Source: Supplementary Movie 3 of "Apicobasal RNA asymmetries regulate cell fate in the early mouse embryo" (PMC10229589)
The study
The authors image live preimplantation mouse embryos to follow where RNA lies inside cells, how it gets there, and whether this matters for cell fate.

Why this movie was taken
To look at RNA foci and microtubules together at high time resolution in a live late 16-cell stage embryo, with no drug treatment stated. Magenta is RNA, labelled with a fluorescent RNA-selective dye (F22 in most of the paper's live imaging). Teal/green is eGFP-MAP2c, a microtubule-associated protein used to show microtubules. The movie opens on the whole embryo (scale bar 10 µm), then a closer view (5 µm) with a boxed region, enlarged beside it (3 µm). Labels mark the apical (outward-facing) and basal (inward-facing) sides. In a playback, white and orange arrowheads mark separate RNA foci. The text gives intervals of about 1 s for this type of imaging; the inset clock reads min:s:ms. Some frames are zooms or repeats, not new time points.

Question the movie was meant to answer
Do RNA foci move over these seconds, and if so, in what direction and how do they relate to the microtubules?

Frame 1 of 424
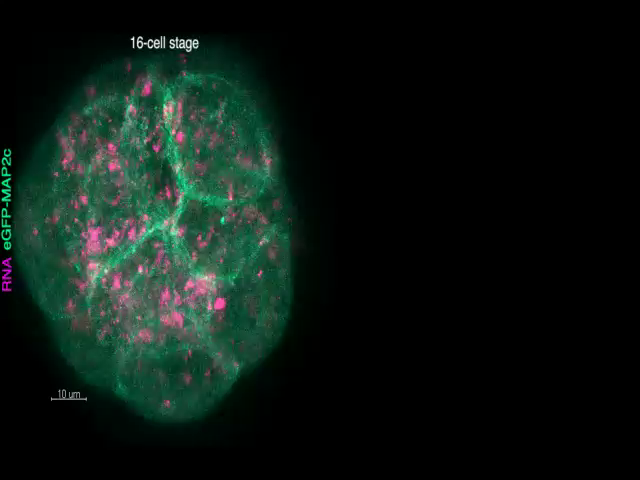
The late 16-cell mouse embryo has outer cells, with an apical surface facing outward and basolateral sides pressed against neighbours, and inner cells enclosed by them. In earlier work, outer cells that keep their apical domain tend toward trophectoderm and inner cells toward the inner cell mass, so how RNA is distributed between the two ends of a cell could matter for fate. These cells lack conventional centrosomes; other studies find that their interphase microtubules grow largely from non-centrosomal sites, including bridges between sister cells. Such arrays could carry RNA by kinesin or dynein, or simply shape the space in which RNA diffuses. The experiment asks which fits, by following foci second by second against the apical-basal axis.

Here the blastomeres are closely apposed, and eGFP-MAP2c is strongest along their contacts, which converge in the embryo's interior, suggesting microtubules concentrated near the cell borders. Weaker, partly fibrous signal fills the cytoplasm, and no clear spindle is visible, so these cells are probably in interphase. RNA is already gathered into many foci of varied size, unevenly shared between regions, some beside microtubule-rich contacts and many away from them. Overlap in one image does not prove attachment, and movement cannot yet be judged.

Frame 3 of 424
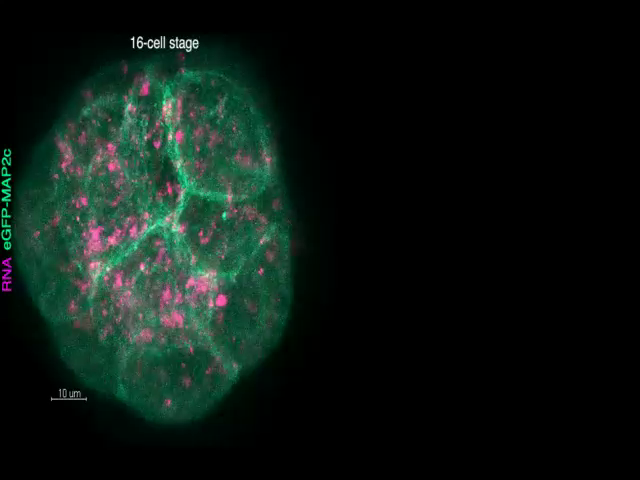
The RNA foci and the microtubule network keep essentially the same arrangement over this interval. The larger foci can be recognised again, and clusters beside the central contacts neither disperse nor join. The small displacements, about 1.5 µm at most, are shared: the large focus near the lower inner contact, a compact eGFP-MAP2c spot in a neighbouring blastomere and the contact junction itself all shift in roughly the same direction, while the dense clusters on the far side of that junction move only about half as far. Foci travelling on microtubules should change position relative to those structures, so this looks more like a tilt of the view than RNA transport.

The persistence does not yet show that these are stable assemblies or RNA held in crowded cytoplasm, because no elapsed time is shown. A few small foci beside the contacts change in brightness, probably by moving in depth or through noise. The eGFP-MAP2c-rich contacts remain intact, with no sign of cells entering division.

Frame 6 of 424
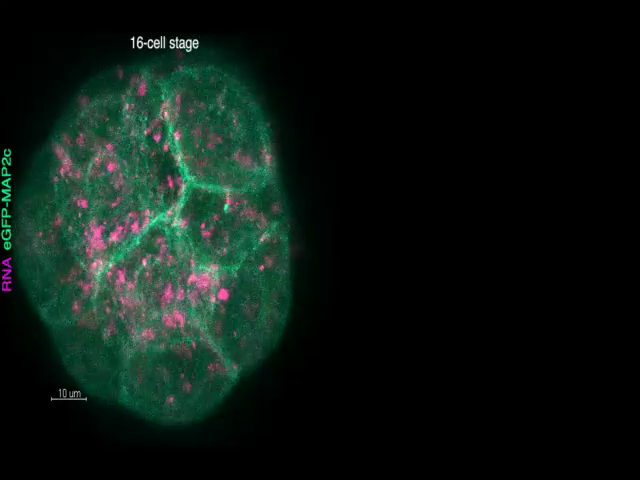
The RNA foci still show no directed transport of their own, and the embryo appears to be turning or tilting as a whole. Around the central contacts, the eGFP-MAP2c-rich junction, the compact microtubule spot in one blastomere, the large RNA focus and several smaller foci shift together by roughly 2 µm. Foci in the blastomeres on the far side of that junction barely move. Motor-driven foci would instead slide relative to nearby microtubules or take individual paths. The uneven shift fits structures at different depths seen from a changing angle, so this may be a change of view and need not reflect elapsed time.

Depth also affects apparent contact: the microtubule spot now lies closer to a string of small foci, but this cannot be read as binding. A few small foci along the upper contact look different, perhaps for the same reason. The large clusters and the contact network persist.

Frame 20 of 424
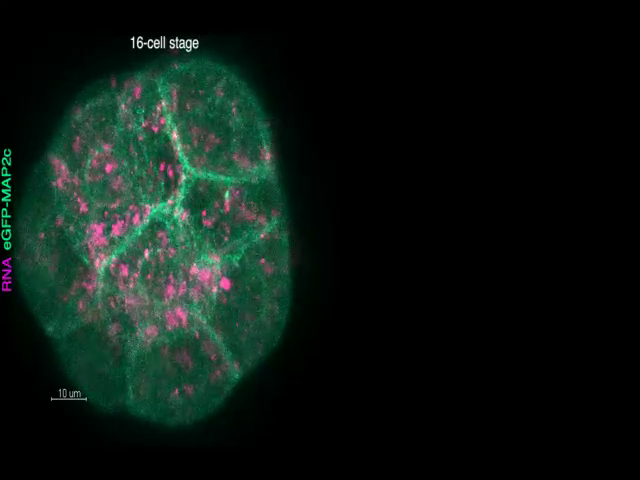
The RNA foci remain in stable groups inside blastomeres that keep their shape and contacts, with no transport evident. Most displacement continues to fit a turning view of the embryo: the large round focus and the compact eGFP-MAP2c structure shift about 3 µm, the central junction about 2 µm, and the dense clusters toward the opposite side of the embryo hardly at all.

The string of small foci that seemed to link the compact microtubule structure to the nearby contact no longer lies between them; RNA now appears beside and beyond that structure. Their earlier alignment was probably overlap between depths, which weakens it as evidence of attachment. The structure itself now looks more rod-like, perhaps a short microtubule bundle seen side-on; an interphase bridge is possible but unproven.

A rounded blastomere at the embryo's lower end is more clearly outlined, probably by the new angle, and shows no spindle that would suggest mitotic rounding.

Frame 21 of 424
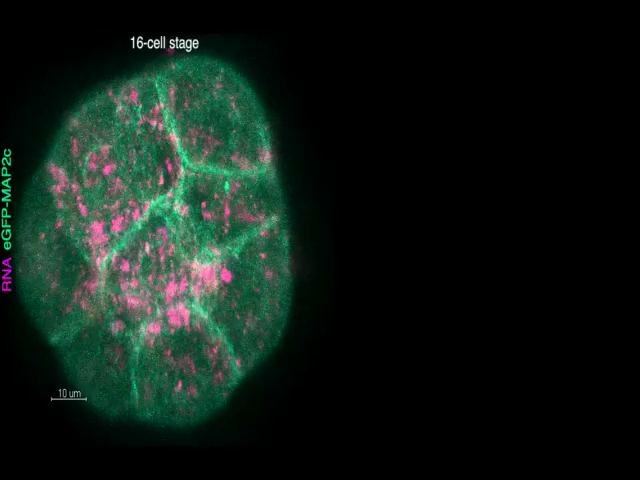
The RNA foci stay within the same cytoplasmic neighbourhoods and show no directed transport. In one frame, the large round focus, a nearby pair of small foci and the adjacent eGFP-MAP2c-rich contact all shift by about 2 µm in the same direction, while the dense clusters across the central junction move well under 1 µm. Motors would not carry RNA and cell borders together, so rotation of the view remains the simplest explanation.

The compact eGFP-MAP2c structure keeps its distance from the neighbouring contact, but a clear gap now separates it from the RNA streak that had seemed to abut it, further weakening the case for attachment. It also looks shorter than the rod I described, so the bundle or bridge reading is less secure; many foci are stretched in the same direction, suggesting optical blur rather than alignment on microtubules.

The RNA and eGFP-MAP2c signals both jump in brightness across the whole embryo in this same step. The lower blastomere's clearer side contacts and larger-looking RNA clusters therefore probably reflect the display and the angle, not microtubule assembly or RNA accumulation.

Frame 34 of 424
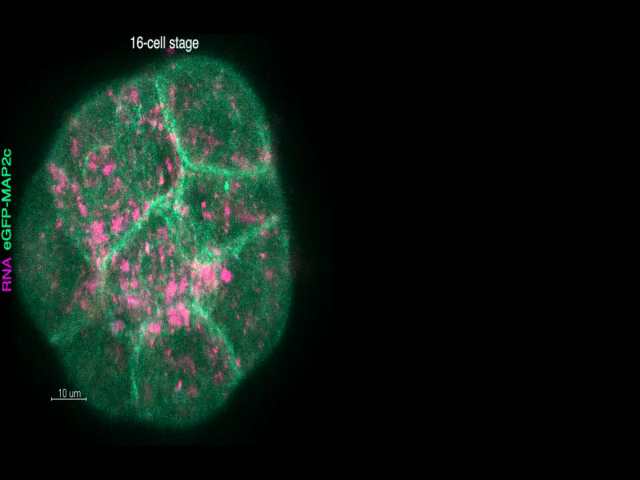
The system shows no visible change: the RNA foci, the compact eGFP-MAP2c structure and the cell contacts all hold their positions, and even the finest foci keep the same shape and brightness. Live cytoplasm imaged seconds apart would normally show at least some jitter of small particles, so this is probably one held image, and the stillness says nothing about whether the RNA is mobile.

That the foci and contacts stopped shifting together supports the view that the earlier displacement came from turning a recorded volume. Those frames may share a single time point, so the foci's persistence across them is not evidence of stable assemblies.

The still view does show a faint curved eGFP-MAP2c outline around several foci in one upper blastomere. This may be microtubules around a nucleus, with the RNA dye marking nucleoli, so not every focus need be cytoplasmic RNA available for transport.

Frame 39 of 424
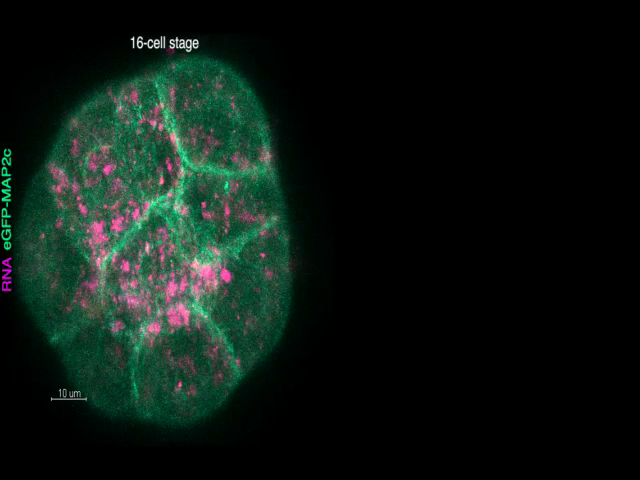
The RNA foci and microtubules still show no movement. The large round focus, the dense clusters near the basal contacts and the eGFP-MAP2c-rich junction all stay in place, and even the pair of small foci beside the compact microtubule structure keeps its spacing. What changes is faint signal: some weak foci in the peripheral blastomeres dim or drop out, and the cytoplasmic haze thins in both channels in a single step, while neighbouring bright foci do not shift. RNA being released or degraded would not be expected to thin the eGFP-MAP2c haze as well. The brightness also returns almost to its level before the earlier jump, so this is a change in the depth or contrast displayed, and the same held image may lie beneath it.

With less haze, the curved eGFP-MAP2c outline in the upper blastomere persists around its foci. That fits a perinuclear boundary with nucleolar RNA inside, but without a DNA marker it stays a guess.

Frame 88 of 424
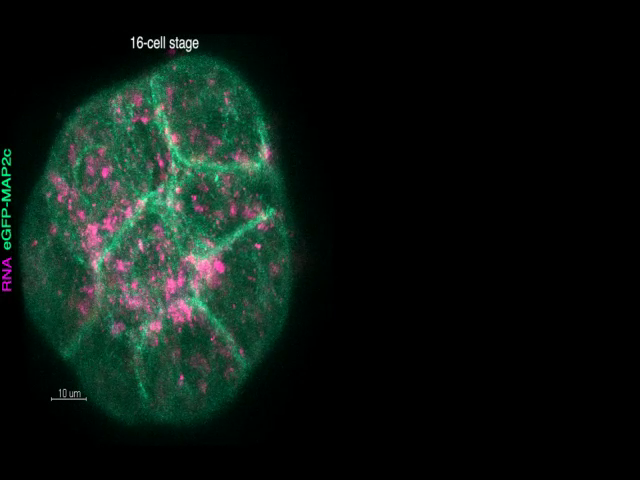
The turn resumes and still reveals no directed RNA transport: the large round focus moves 2.5–3 µm together with the adjacent clusters and eGFP-MAP2c-rich contact, while dense clusters in the opposite blastomere shift about 2 µm in a different direction, as parts at different depths would. Foci that had looked stretched in parallel now look rounder, strengthening the case that their alignment was optical blur along depth, not RNA lying on microtubules.

The new angle clarifies cell architecture. The contacts flanking the lower blastomere now run straighter and spread outward, so I overstated its roundness; it is probably an outer cell with a narrower basal end. Large RNA clusters crowd around the inner ends of these contacts, whereas foci are sparser and smaller toward that cell's apical surface. This is consistent with basal enrichment, but the clusters could belong to overlapping inner cells.

The curved eGFP-MAP2c outline in the upper blastomere persists as the view turns, as expected of a shell, perhaps around a nucleus.

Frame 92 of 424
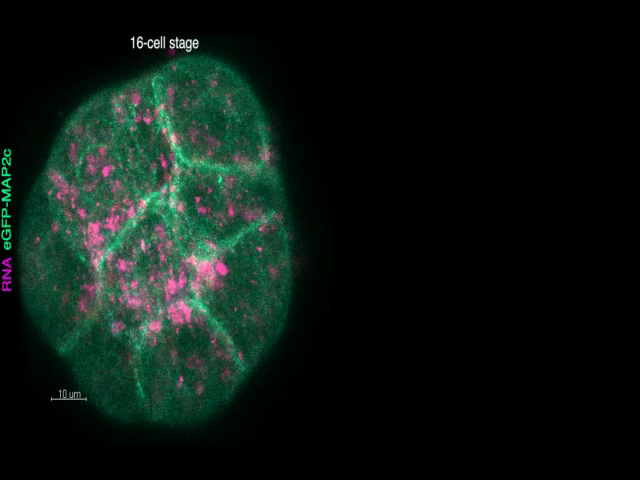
The RNA foci still give no sign of directed transport: the large round focus and the compact eGFP-MAP2c structure shift together by slightly under 1 µm, in the opposite direction to the preceding turn. The turn has reversed, and the arrangement of foci closely matches one seen earlier at this angle. One focus in the blastomere containing the compact structure seems to come about 1 µm closer to a neighbouring pair of foci; because the pattern around it returns with the angle, parallax is a better explanation than its own movement.

The RNA and eGFP-MAP2c signals at the outer end of the upper contact fade together, which argues for a changed depth of view over local RNA loss or microtubule disassembly. Signal near the apical edges is therefore angle-sensitive, weakening the sparse apical RNA I noted as evidence of basal enrichment. The large clusters nevertheless remain around the lower cell's inner contacts, so basal enrichment is still possible.

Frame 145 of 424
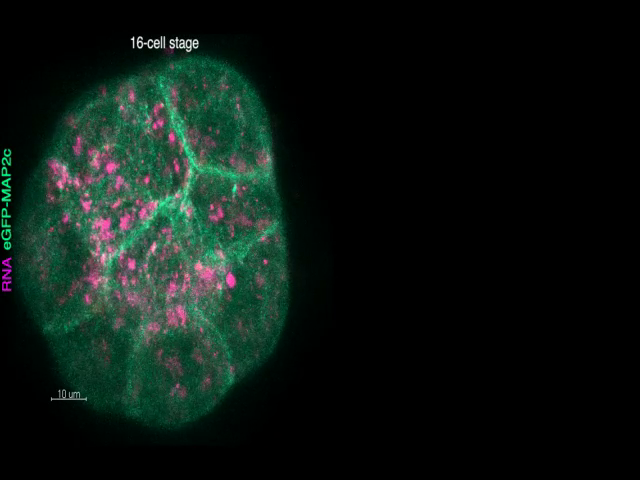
The RNA foci still show no transport of their own; the embryo turns back through angles already seen and a little beyond, then slows. As it does, the foci return almost exactly to their earlier arrangement, as expected of one recorded volume and not of RNA moving through live cells. The large round focus, the compact eGFP-MAP2c structure and the central contact junction shift together by about 4–5 µm, while clusters across the junction move less and in a different direction, as expected of structures at different depths.

The turn separates the large round focus from the RNA cluster it seemed to join, so they are probably distinct bodies that overlapped. RNA at the inner ends of the lower blastomere's contacts dims along with the contacts' eGFP-MAP2c, while foci in the upper outer blastomere grow more prominent. Together these fit changing depth better than RNA redistribution, so the dimming says nothing either way about basal enrichment. The lower blastomere's side contacts now bow outward, so the narrow basal end I inferred was probably an effect of angle. RNA inside its darker centre could be nucleolar, but without a DNA marker that is a guess.

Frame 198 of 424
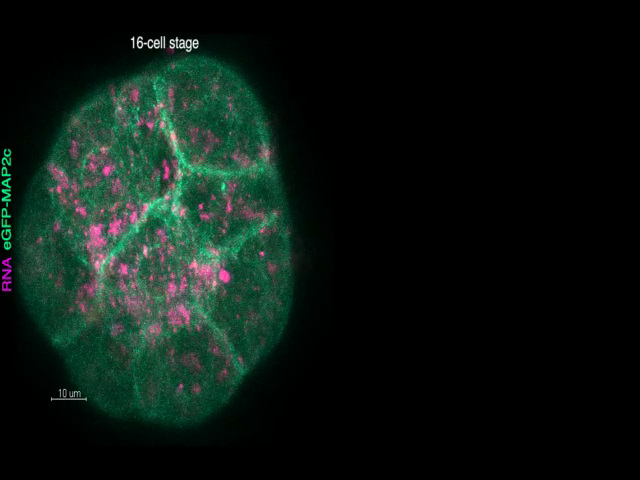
The RNA foci show no transport of their own; the embryo's turn reverses once more, retraces its previous angles and comes to rest. The compact eGFP-MAP2c structure and central junction shift back about 3 µm, the large round focus about 2 µm, and they then stay almost still. As the angles recur, so does the arrangement of foci, which again fits one recorded volume.

RNA clusters at the inner ends of the lower blastomere's contacts brighten and later fade again, in step with those contacts' eGFP-MAP2c. The late fading comes with almost no displacement, so a changed depth of view explains it better than RNA loss or microtubule disassembly.

The grouped RNA beside the compact structure resolves into separate foci as the angle changes, so it was probably overlap. Near the central junction, an elongated pair of foci lies in a pocket poor in eGFP-MAP2c, showing that RNA can sit close to a microtubule-rich contact without obvious microtubule signal around it. The pocket's identity is unclear.

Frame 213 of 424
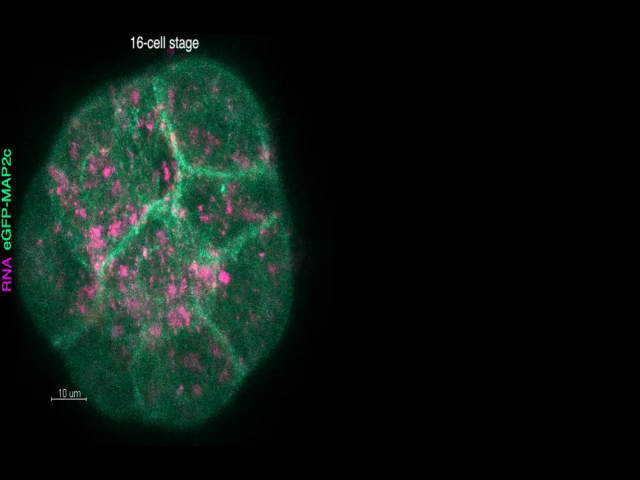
The RNA foci and eGFP-MAP2c-marked microtubules show no rearrangement. The large round focus, the central junction, the lower blastomere's contacts and the dense clusters across the central junction all shift together by about 0.4 µm. A turn would move structures at different depths by different amounts, and motors would move RNA relative to the contacts, so an equal shift everywhere is a sideways slide of the whole view.

The elongated RNA pair keeps its shape and its place in the eGFP-MAP2c-poor pocket, and the curved outline around foci in the upper blastomere is unchanged, so neither the pocket nor the possible nucleus becomes easier to identify. Because elapsed time is still unproven, this stillness does not show that the RNA is anchored. Whether foci move along microtubules has to be judged from timed images at higher magnification.

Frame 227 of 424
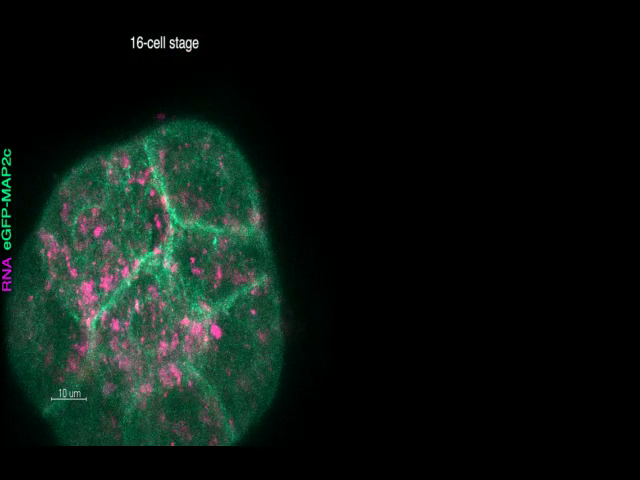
The system still shows no directed RNA transport. The whole embryo shifts about 15 µm in uneven steps, carrying the RNA foci, eGFP-MAP2c-rich contacts and apical surfaces together. Motors moving RNA inside cells would not move the embryo's outline too, so this is almost certainly a change of view. The shift differs by up to about 2 µm between regions, with foci near the upper apical edge moving slightly more than the central junction. This suggests that some tilt continues and leaves no need to invoke independent RNA movement.

The elongated RNA pair beside the junction looks more widely separated midway, then compact again, while its eGFP-MAP2c-poor pocket persists; changing overlap in depth fits better than foci splitting and rejoining. The curved eGFP-MAP2c outline in the upper blastomere stays with its enclosed foci, still consistent with a nuclear boundary. The lower blastomere's apical part leaves the view, so its basal RNA enrichment cannot be tested here.

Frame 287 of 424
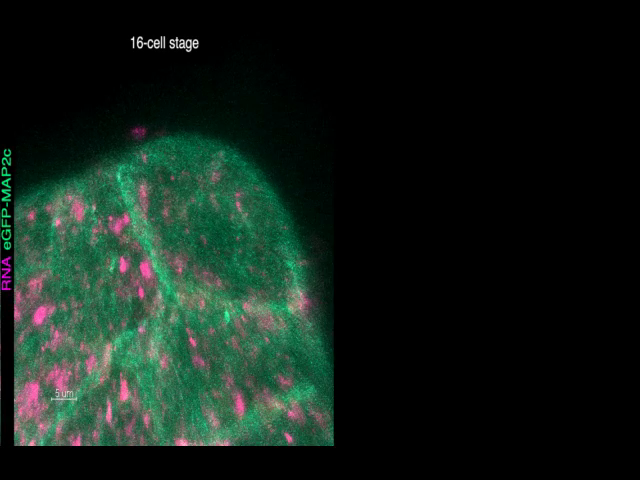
The RNA foci still show no transport of their own. The embryo first shifts as a whole, then tilts quickly while it is magnified about 1.4-fold, so foci spread apart in proportion to the contacts. As it tilts, foci and the compact eGFP-MAP2c structure lengthen together, and the streaks fan out from the central junction. Foci lined up along microtubules could look like this, but because both markers stretch and the streaks cross several cells, blur along depth in a tilted volume is likelier. Some of the fibrous signal below the junction may still be real microtubules.

The elongated RNA pair beside the junction separates into at least three foci, some outside the darkest part of the eGFP-MAP2c-poor pocket, so I placed the whole group in that pocket too confidently. The curved outline in the upper blastomere can no longer be traced clearly, leaving its nuclear identity unsupported here. The upper outer cell has RNA along its contacts and little in its centre, compatible with basal enrichment but also with neighbouring RNA overlapping those borders.

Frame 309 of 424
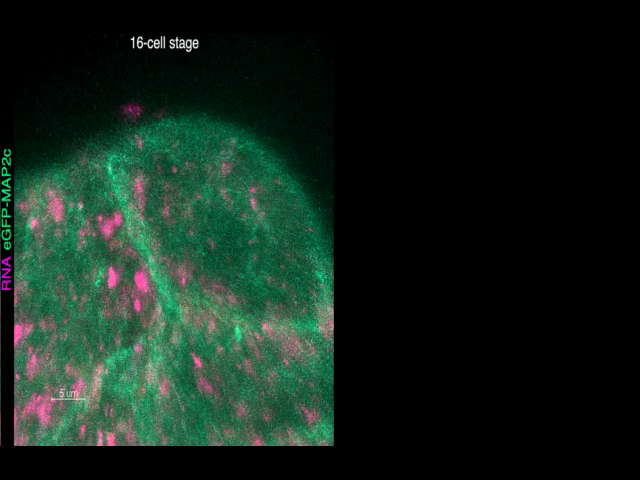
The RNA foci show no transport of their own. Foci, contacts and the apical surface hold still, spread apart together by roughly 1.2-fold, then hold still again, so this is mainly magnification, with slight regional differences suggesting a little remaining tilt. The large foci beside the central lateral contact keep their arrangement, as does the small compact eGFP-MAP2c spot beneath the upper outer cell.

The closer view shows which cell holds which RNA. The largest, brightest foci along that lateral contact lie on the neighbour's side, while the upper outer cell holds smaller, scattered foci and a diffuse RNA haze along its basal contact. I therefore read RNA "along its contacts" too simply. The haze could be fine RNA near the basal cortex or out-of-focus signal from the cell below.

This cell's eGFP-MAP2c-poor centre has faint curved edges, possibly perinuclear microtubules, and a short string of foci lies near one of them. That proximity does not show attachment, which needs timed movement to test.

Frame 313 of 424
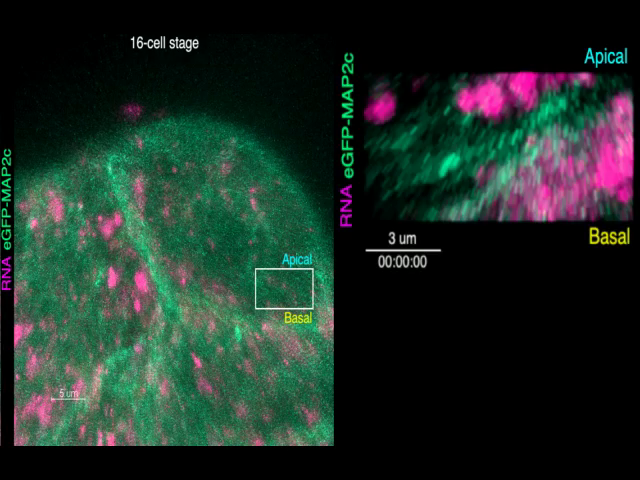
The outer cell's RNA is now shown at the start of a timed sequence, with the clock at zero, so this is a starting arrangement and not yet evidence of transport. The wider embryo is unchanged. The enlarged region lies just above the upper outer cell's basal contact, and its outer side comes within about 2 µm of the microtubule-rich cortex, where the apical surface curves down the embryo's flank. Apical cytoplasm therefore lies on its outward side as well as beyond the edge labelled apical, and movement away from either may be partly basal.

Within this region, RNA forms large foci, roughly 1 µm across, on the apical-facing side, and a granular mass with larger clumps toward the basal side. An eGFP-MAP2c-rich band runs obliquely between them, containing little RNA until it blends into the basal mass. This band could be a microtubule track linking the two pools or simply cytoskeleton separating them. Its short parallel streaks are probably depth blur, since RNA is streaked too, so they should not be read as single filaments.

These foci look far brighter than in the boxed area, probably through different contrast or depth, so the basal haze I noted may include real fine RNA, but a neighbouring cell could still contribute.

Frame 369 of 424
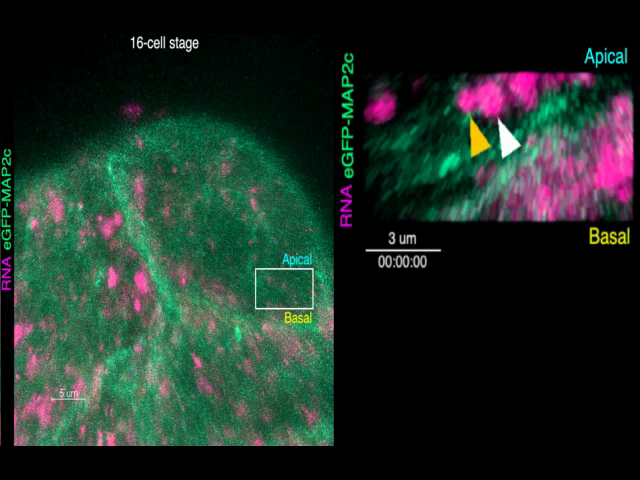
Two RNA foci in the outer cell now move on their own, the first clear sign of this in the movie. Within 1.46 s the pair leaves the apical-facing cluster and shifts about 1.3 µm, mostly sideways, while the neighbouring isolated focus and the eGFP-MAP2c band stay nearly in place, so whole-cell drift cannot explain it. The pair holds its course, passing about 2.7 µm by 2.92 s and drawing beside the isolated focus by 4.39–5.85 s; one is still at the region's edge at 7.31 s and neither at 8.78 s. The early speed, about 0.9 µm/s, is within the range of kinesin or dynein and fast for diffusion of bodies this size, although cytoplasmic flow remains possible.

The path runs roughly parallel to the microtubule-rich band without crossing to the basal mass, so a track is plausible but contact is unproven. The isolated focus gains no lasting RNA signal, so the pair probably left instead of merging with it. The large basal clump becomes less distinct, but RNA signal across the region falls by about a quarter over the sequence while eGFP-MAP2c barely changes, so bleaching or depth may explain it.

The clock, having reached 13.17 s, is back at zero: the arrowheads mark this pair for replay, not RNA returning.

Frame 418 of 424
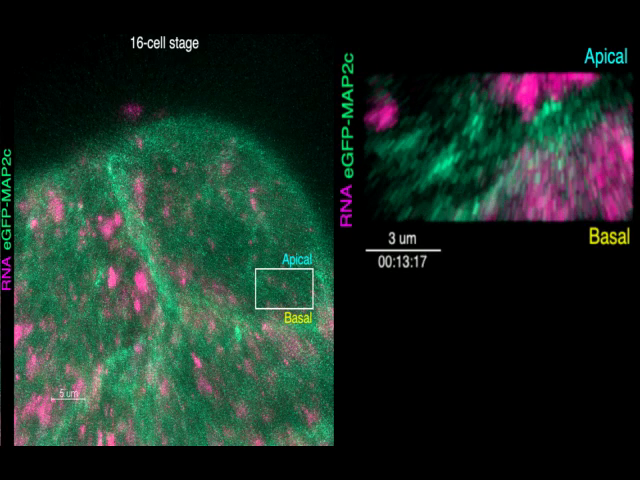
The marked RNA pair travels directionally through the outer cell, almost in single file. After the held start, both foci move about 2.7 µm by 2.92 s and about 4.4 µm by 5.85 s, staying about 1 µm apart, and the white-marked focus follows the orange-marked one's path to within roughly 0.2 µm once under way. The orange-marked focus is last seen at the region's edge at 5.85 s and the white-marked one there at 7.31 s; neither is present at 8.78 s. They probably left this region, though a depth change cannot be excluded.

Both run at nearly 0.9–1 µm/s for the first 3 s and slow to about half that near the isolated focus, averaging about 0.75 µm/s. The sustained heading suits motor transport better than diffusion, and following one path fits a shared track or carrier. The isolated focus and apical-facing cluster largely stay, ruling out bulk drift, although a local flow remains possible. Toward the edge labelled basal the foci advance only 1 and 2 µm, but their sideways course also leads away from the flank's apical surface, so the journey is obliquely apical to basal.

The path lies within about 15° of the main eGFP-MAP2c band but beside it, where the signal is below the region's average. This is consistent with sparse microtubule tracks, but no filament is resolved beneath the foci. Without drug disruption or a visible motor, attachment is inferred, and two foci cannot show that basal transport is general.

